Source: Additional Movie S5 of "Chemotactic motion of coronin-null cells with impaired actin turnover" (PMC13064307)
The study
The authors film starved, cAMP-pulsed Dictyostelium discoideum cells without the actin-regulating protein coronin A near a micropipette releasing the chemoattractant cAMP, and examine how they form protrusions and orient.

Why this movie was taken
It follows cell shape and contact with the glass together. Left: bright-field. Middle: bright-field in blue with calnexin-mCherry (CNX, red), a marker of the endoplasmic reticulum. Right: reflection interference contrast microscopy (RICM), which shows only the parts of cells attached to the glass, here as dark areas. The cells also express GFP-LimEΔ (filamentous actin), which has no labelled panel. The pipette, seen in bright-field, is repositioned during the recording. The printed clock runs from 0 to 748.88 s over 93 frames. Scale bar 10 µm.

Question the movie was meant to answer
How do the cells' protrusions relate to the pipette position and to contact with the glass over time?

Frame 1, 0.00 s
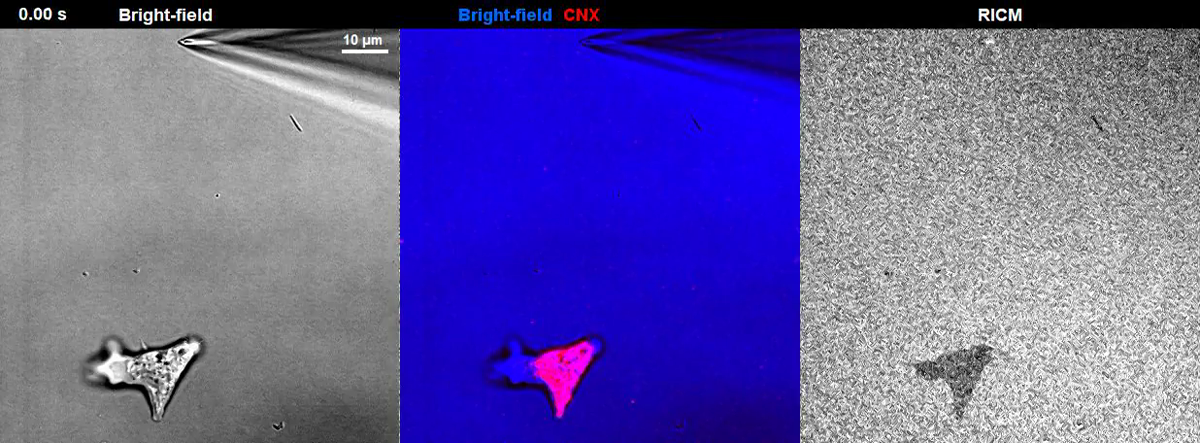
A starved *Dictyostelium* cell normally reads a cAMP gradient through G-protein-coupled receptors spread over its surface. Signalling through Ras and PI3K, among other routes, biases Arp2/3-driven actin assembly toward the source, while myosin II contracts the rear and sides. This cell lacks coronin A, usually described as promoting actin-filament turnover. That role rests on indirect evidence in cells, and cAMP-pulsed cells lacking it were reported to chemotax normally (PMC7073074). The experiment probes whether such a cell can place its protrusions toward a cAMP pipette, redirect them when the source moves, and anchor them to the glass.

At the start the single cell lies roughly 70 µm from the pipette tip and is not clearly polarised toward it. It has three extensions: two tapering corners and a broader, lobed protrusion directed sideways relative to the source. Calnexin-marked ER fills the body and most of the two corners but stops sharply at the base of the lobed protrusion. Pseudopods packed with actin and fresh blebs can both exclude organelles, so without the LimEΔ signal its type is undecided. RICM shows the body in close contact with the glass. The footprint continues about 3 µm past the ER into the protrusion's base, but the rest of that protrusion leaves none, so it probably projects above the glass. One frame cannot tell whether any extension is growing or retracting.

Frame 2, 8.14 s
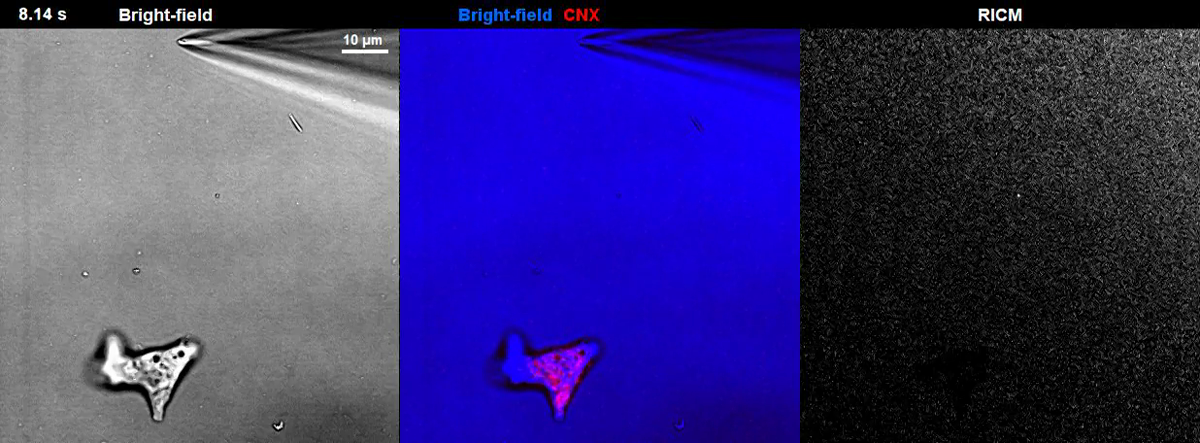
The cell is reshaping its ER-free protrusion while the body stays in place. Over 8 s the small lobe on the pipette-facing side of that protrusion has broadened into a blunt arm, and the separate bulges look more merged. Local actin growth or pressure-driven bulging could each do this within seconds, and without LimEΔ they cannot be separated. Calnexin-marked ER still stops at the protrusion's base, so its exclusion has lasted at least this long. The two tapering corners barely move, so the cell has not committed to a single front toward the cAMP source.

Round, calnexin-poor vacuoles stand out in the body, possibly contractile vacuoles or endosomes, though a focus change could also reveal them. The RICM image has dimmed overall, so the faint remaining footprint shows the body still attached but cannot tell whether the arm touches the glass.

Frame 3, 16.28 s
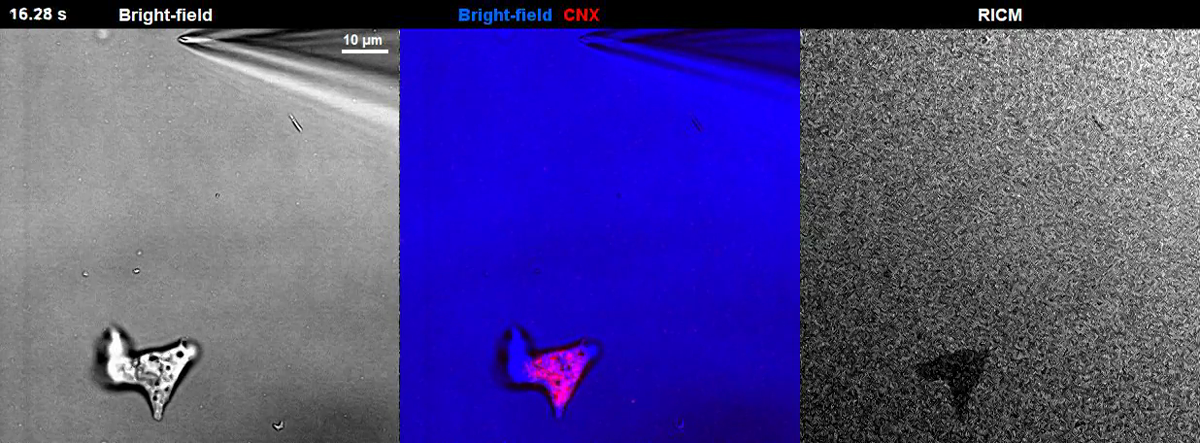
The cell extends its ER-free arm slightly while the attached body stays put and acts as an anchor. The arm narrows and its tip gains about 1 µm roughly toward the cAMP source, while the body outline barely changes. The RICM signal has recovered, and the dark footprint matches the ER-filled body and reaches into both tapering corners. It continues only about 2 µm beyond the ER into the protrusion's base. The arm and its neighbouring lobe therefore still probably project above the surface, or lie too far from it to register. A protrusion attached only at its base has little grip for pulling the cell, which may be why the body has not advanced.

Calnexin still stops near the protrusion's base after 16 s. An organelle-excluding actin network could maintain that boundary, as could persistent cortex left behind after a bleb, so its origin remains open. The round calnexin-poor vacuoles persist, making a focus artefact less likely.

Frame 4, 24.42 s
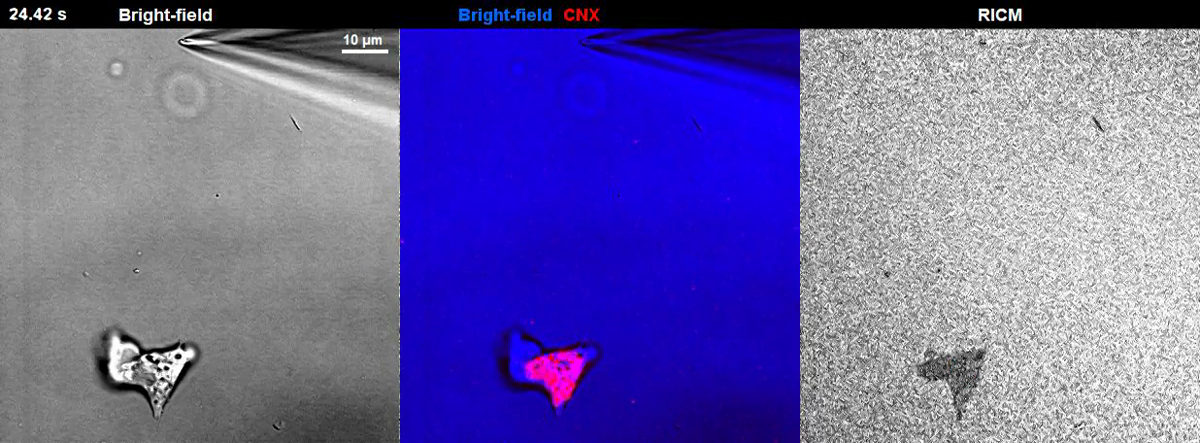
The cell is reorganising its ER-free protrusion rather than driving it toward the cAMP source. The pipette-facing arm looks shorter and blunter, while the cytoplasm beside it has broadened toward the body and partly filled the notch between them. Cortical contraction could push fluid sideways into a weaker region, or actin could be assembling anew there; neither can be told apart without LimEΔ.

RICM still shows the main footprint under the ER-filled body, so adhesion continues to hold the cell in place. The protrusion's base was already in contact at the start, but a small new dark patch now projects beneath the broadened region on the notch side, so contact there is probably spreading with the cytoplasm, though the noisier earlier image could have hidden it. Calnexin still stops near the protrusion's base; its brighter signal cannot be read as more ER because the RICM image brightened too. The tapering corner nearest the pipette ends in a more distinct, rounded, calnexin-poor cap beyond the footprint, so ER does not fill that corner to its tip. The cell therefore still has competing protrusions and no clear front.

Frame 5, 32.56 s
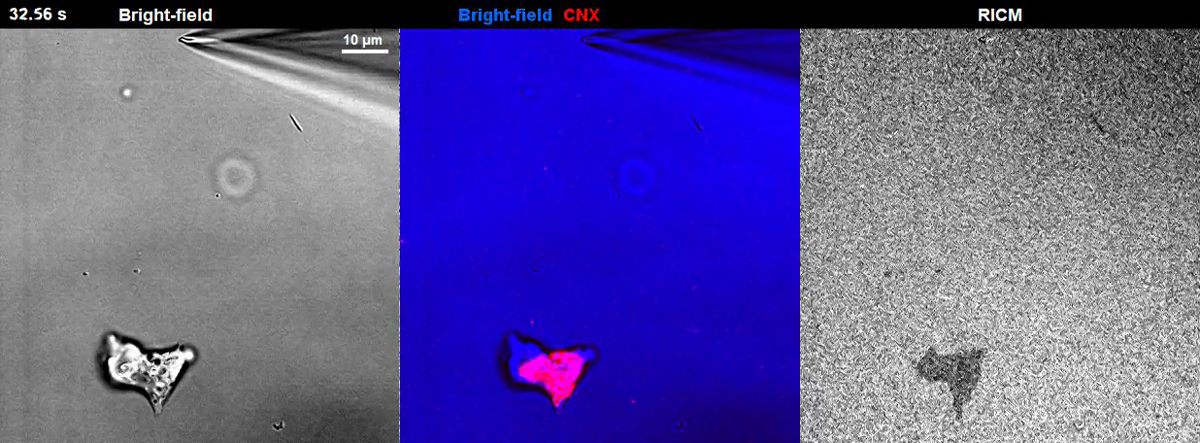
The cell continues to merge its separate ER-free lobes into one broader protrusion. The pipette-facing arm has shrunk to a short peak, and cytoplasm now fills more of the notch between it and the body. The loss of the arm as the region beside it fills suggests cytoplasm is being redistributed, perhaps by cortical contraction, although new actin assembly at the notch could contribute. The cell has gained no clear ground toward the cAMP source, and the corner pointing away from the source has begun to shorten, by nearly 2 µm since 16 s.

RICM again shows a small dark projection on the notch side of this region's base, beyond the edge of the calnexin-marked ER. Its persistence makes a real contact more likely than noise, while most of the protrusion still leaves no footprint. The main footprint is otherwise largely unchanged and still anchors the body. Calnexin's boundary has not held: the ER has crept about 3 µm into the protrusion's base since the start, over a metre-stick of glass-fixed position, as the protrusion's outer edge drew back by a similar distance. Whatever excludes the ER is therefore yielding in this non-advancing protrusion. The ER-poor cap remains at the corner nearest the pipette.

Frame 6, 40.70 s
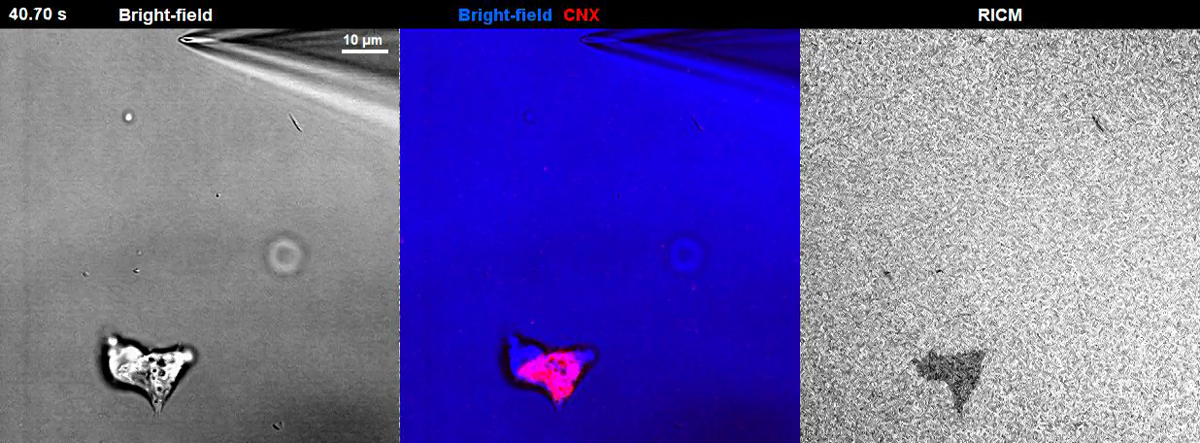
The cell largely holds its shape over these 8 s, still anchored beneath its ER-filled body and without a front committed to the cAMP source. The pipette-facing arm remains a short peak, now ending in a small rounded knob, so its earlier shrinkage has not reversed into growth toward the source. The corner pointing away from the source keeps thinning and has lost more than 2 µm since 16 s.

RICM shows the dark projection at the base of the ER-free protrusion for a third consecutive frame, now more continuous with the main footprint. This strengthens the case for a real but limited contact, although the sharper RICM image prevents me from calling it spreading adhesion. The outer part of the protrusion still leaves no clear footprint, so the cell probably has little grip there with which to pull itself forward.

Calnexin's boundary pauses where it stood 8 s earlier, about 3 µm deeper in the protrusion's base than at the start. The organelle barrier is thus not fixed, and here it has retreated as the protrusion failed to advance. The round calnexin-poor vacuoles look more distinct, but a small focus shift could explain that.

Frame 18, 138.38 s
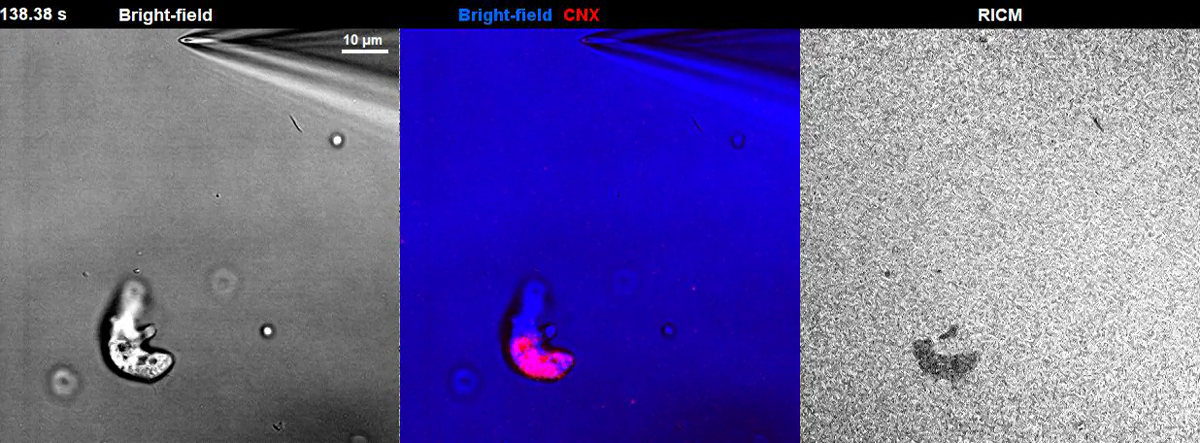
The cell is giving up its old corners and building a front roughly toward the cAMP source. First the sideways ER-free lobe rounded up and gained some dark footprint. By about 90 s a slender arm had shot out obliquely toward the pipette side and touched the glass at an isolated spot. That arm then shortened to a knob, still over its dark patch, while a neighbouring lobe grew to more than 10 µm, pointing within some 15° of the pipette. The long lobe is blurred and leaves no footprint, so it probably rises above the glass. Contact with the glass therefore did not decide which protrusion won.

Both tapering corners have retracted and rounded off, and the footprint has shrunk there, probably through myosin II contraction and detachment. That contraction could also push cytoplasm forward, alongside actin assembly. Calnexin-marked ER now occupies part of the old protrusion's base, so its boundary is movable, yet the new front remains ER-free.

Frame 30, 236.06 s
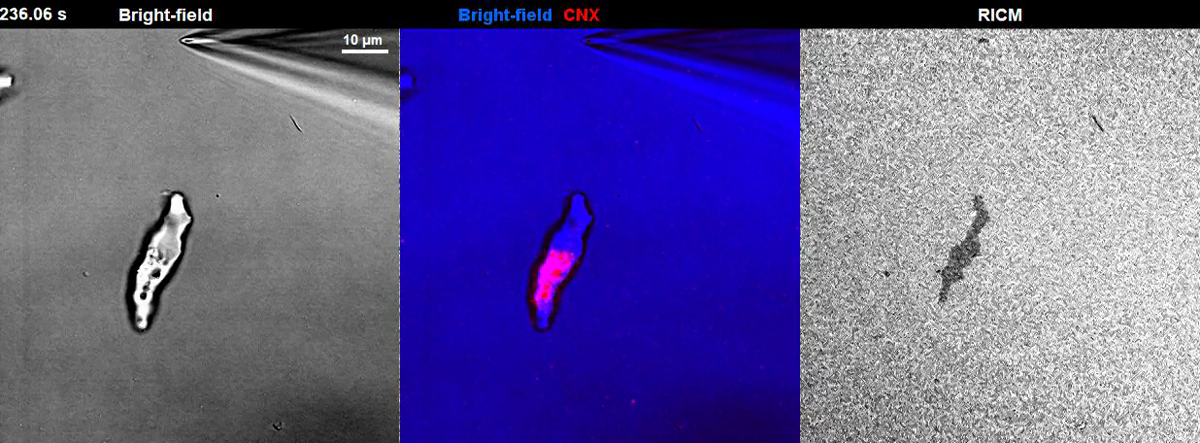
The cell has become polarised and is now crawling toward the cAMP source, with its front about 33 µm from the pipette tip. The raised lobe first lowered and touched the glass with a small patch near its tip by 171 s, while a separate footprint still held the rear. The front patch then enlarged as the rear one shrank almost to nothing by 220 s, and the back was drawn in. Contact therefore did not select this protrusion, but anchoring it preceded the body's advance. Adhesion at the front probably gave traction while myosin II contraction helped release and pull in the rear.

Calnexin-marked ER moved only after the front attached. A thin strand led forward from 187 s and the ER formed two masses by 195 s, then gathered mid-cell, leaving the front and narrow tail ER-poor. The front split into two lobes around 187–203 s but ended as one tip, so lacking coronin A did not stop this cell resolving competing lobes and orienting, though more slowly or not than normal cannot be judged here.

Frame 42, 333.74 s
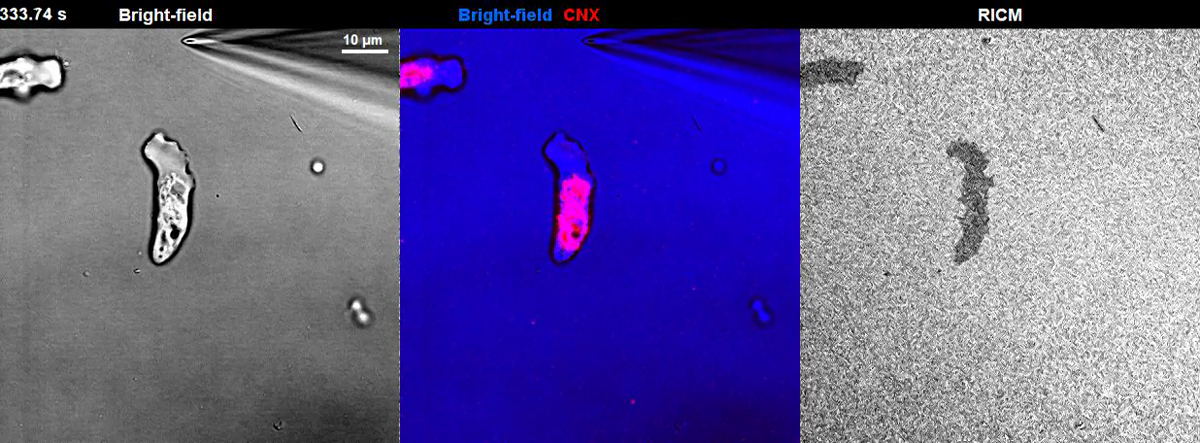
The polarised cell keeps crawling toward the cAMP source on a front that now stays close to the glass. It covers about 13 µm, some 3 µm by 285 s and the rest afterward, leaving its front about 21 µm from the pipette. Front and rear speed up together. In the slow phase, the RICM footprint widens by nearly half and becomes continuous; it now spans nearly the whole cell, so better grip may have helped, although stronger actin-driven protrusion could too.

Between 301 and 317 s the front bends to the side away from the pipette, about 30° off course. A small contact patch beneath it fills in by 334 s. Attachment thus follows protrusion quickly, but does not ensure accurate aim. Fine spikes around the tip could be filopodia.

Calnexin-marked ER moves forward at a steady pace while the front changes speed. During the slow phase it shortens the ER-free front from about 13 to 7 µm; once the front speeds up, that zone lengthens again to about 9 µm. The ER-free zone therefore reflects how fast the front outruns the body. A second cell enters, heading roughly toward the source; its front is likewise attached and ER-free, so this organisation is not unique to the first cell.

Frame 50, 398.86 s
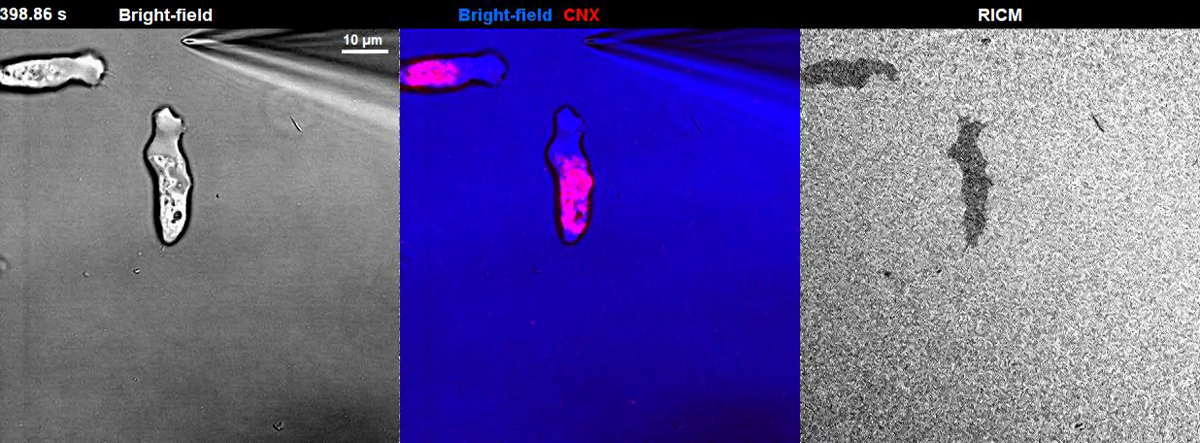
The leading cell corrects its off-course turn by growing a new tip instead of withdrawing the attached front. Between 342 and 358 s a narrow knob extends about 3 µm from the pipette-facing side of the bent front, stalls, then widens into a full lobe by 390 s. It heads within about 20° of the source, leaving the front 15 µm from the pipette. The knob initially outruns the RICM footprint, which fills in beneath it by 390 s, so protrusion again precedes attachment. The older sideways contact stays fixed on the glass and becomes a shoulder as the cell crawls past. Attachment therefore did not lock in that direction; receptor signalling probably shifted actin assembly toward the source, though LimEΔ is needed to show this.

The rear retracts steadily by about 4 µm while calnexin-marked ER follows, leaving the new lobe ER-free. The second cell advances faster, about 8 µm, with its ER-free front lengthening as its ER follows by only about 5 µm. Its leading contact narrows to a strip along one side of that front, so contact there is uneven.

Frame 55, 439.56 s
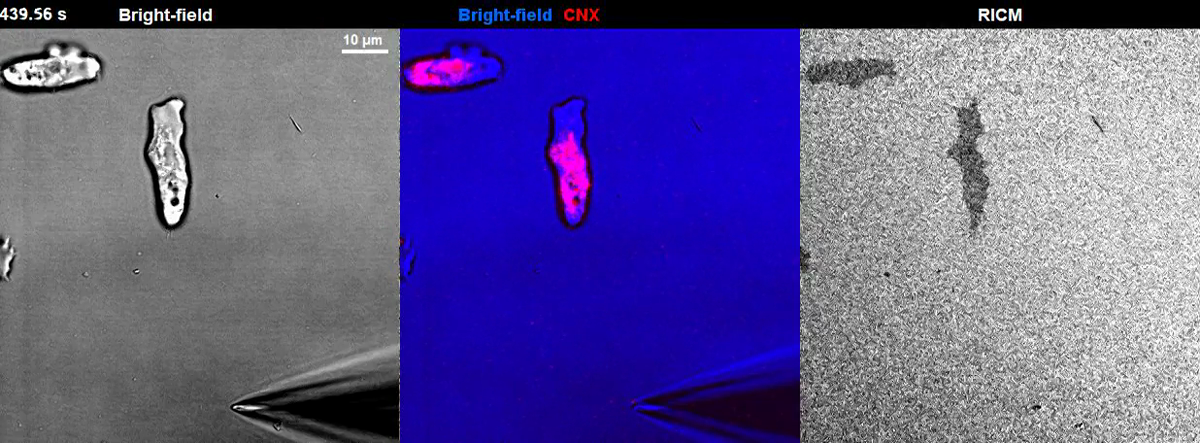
The experimenter has reversed the gradient, and the leading cell has stopped gaining ground without yet making a new front. The pipette has moved aside by 407 s, passes beside the cell at 423 s and lies behind it by 439 s, about 40 µm from its rear. The old front advances only about 2 µm, all before 423 s, then stays blunt and attached. The rear still closes up by nearly 4 µm and calnexin-marked ER moves forward about 5 µm, shortening the ER-free front. Lost receptor input may have weakened actin-driven protrusion while myosin II kept pulling in the rear, though its front could also have stalled by chance.

The second cell stops advancing after 415 s, and its ER likewise edges about 2 µm into the stalled front. Between 431 and 439 s it puts out rounded, ER-poor lobes on the flank facing away from the new source. They leave no footprint and appear within one frame, which suggests blebs, but LimEΔ would be needed to exclude pseudopods. A third cell's attached, ruffled edge enters, too little to judge its direction.

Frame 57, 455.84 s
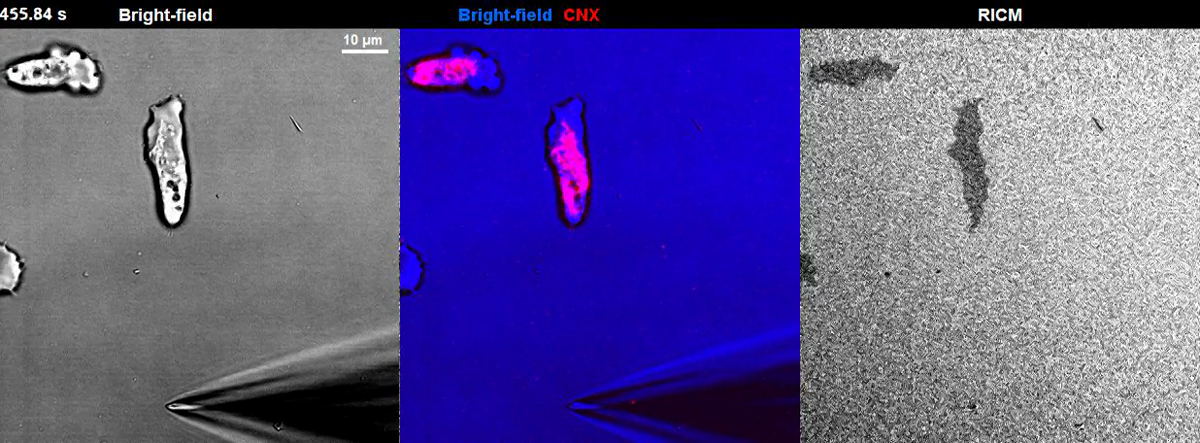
The leading cell has still not answered the reversed gradient with a new front. The pipette moves once more before 448 s, now almost in line behind the cell and about 40 µm from its rear, yet both ends stay in place. Inside, however, calnexin-marked ER creeps another 2–3 µm forward as a narrowing tongue into the ER-poor old front. Since the outline barely moves, the organelle barrier there is probably loosening, as would happen if front actin thinned, though LimEΔ is needed to test this. The footprint persists under both ends, so loss of adhesion does not explain the stall.

The second cell multiplies its rounded, ER-free lobes, which by 448 s ring its front, including the side facing the pipette, and persist at 456 s. They overhang an almost unchanged footprint, consistent with pressure-driven blebbing without a chosen direction. The third cell's leading edge extends about 2 µm, mostly before 448 s, over an attached patch; it shows no calnexin, but too little of the cell is visible to tell ER exclusion from absence of the marker.

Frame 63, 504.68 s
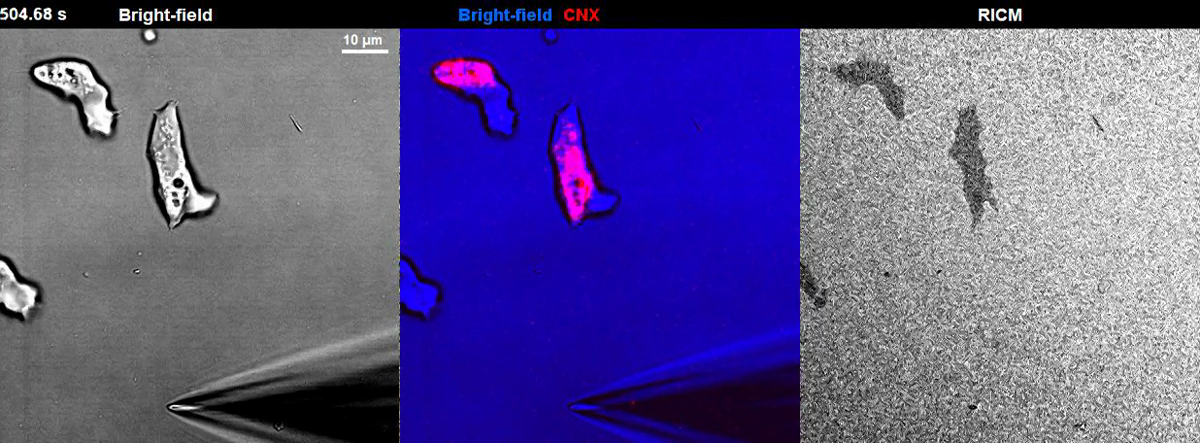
The second cell has now redirected its front toward the moved source, whereas the leading cell has only begun to do so. By 464 s the second cell's ring of lobes gives way to a slender side arm and a broader front lobe. Both are ER-free and point roughly toward the pipette, but only the broader one gains a footprint, growing from 464–472 s. The unattached arm shrinks after 480 s and is gone by 496 s, while the winner lengthens and bends the cell to within about 15° of the source. Here attachment accompanies success, unlike in the first cell's initial choice, though it may not be the cause.

The leading cell keeps its old, narrowing front attached. A blurred, ER-free lobe bursts from the flank near its former rear at 472 s, touches the glass slightly by 496 s, and reaches about 6 µm at 504 s, still pointing sideways. Fresh receptor signalling may have broken the rear's inhibition, but a bleb start is possible. The third cell advances broadly toward the pipette.

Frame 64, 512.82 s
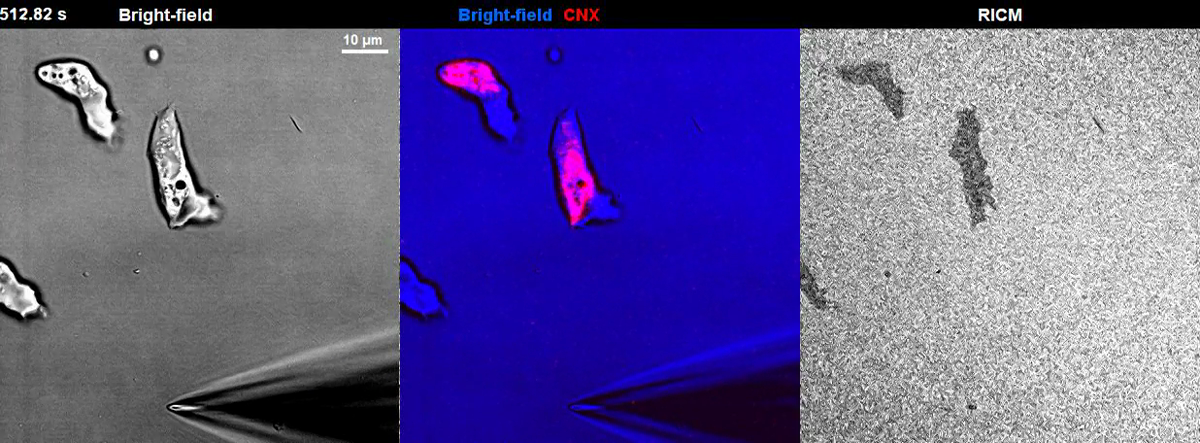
The leading cell's new flank lobe is shifting toward the source rather than lengthening. It swings about 2 µm toward the pipette and partly fills the notch between itself and the former tail, becoming more angular and folded. The narrow contact beneath its base grows only slightly and reaches no farther out, so the outer few micrometres still leave no footprint. The lobe is thus being re-aimed with little new grip. New actin assembly along the pipette-facing side could drive this, as could cytoplasm redistributed after a bleb. Calnexin-marked ER concentrates toward the former rear but stops at the lobe's base, and the old front narrows to a single tip without releasing its contact. The cell has therefore not yet completed its turn.

The second and third cells each advance roughly 2 µm broadly toward the pipette. The second draws in its ER-filled rear slightly as its ER-free tip outruns the footprint, whereas the third gains slight contact near its leading edge. Their continued advance suggests the moved source is still guiding them.

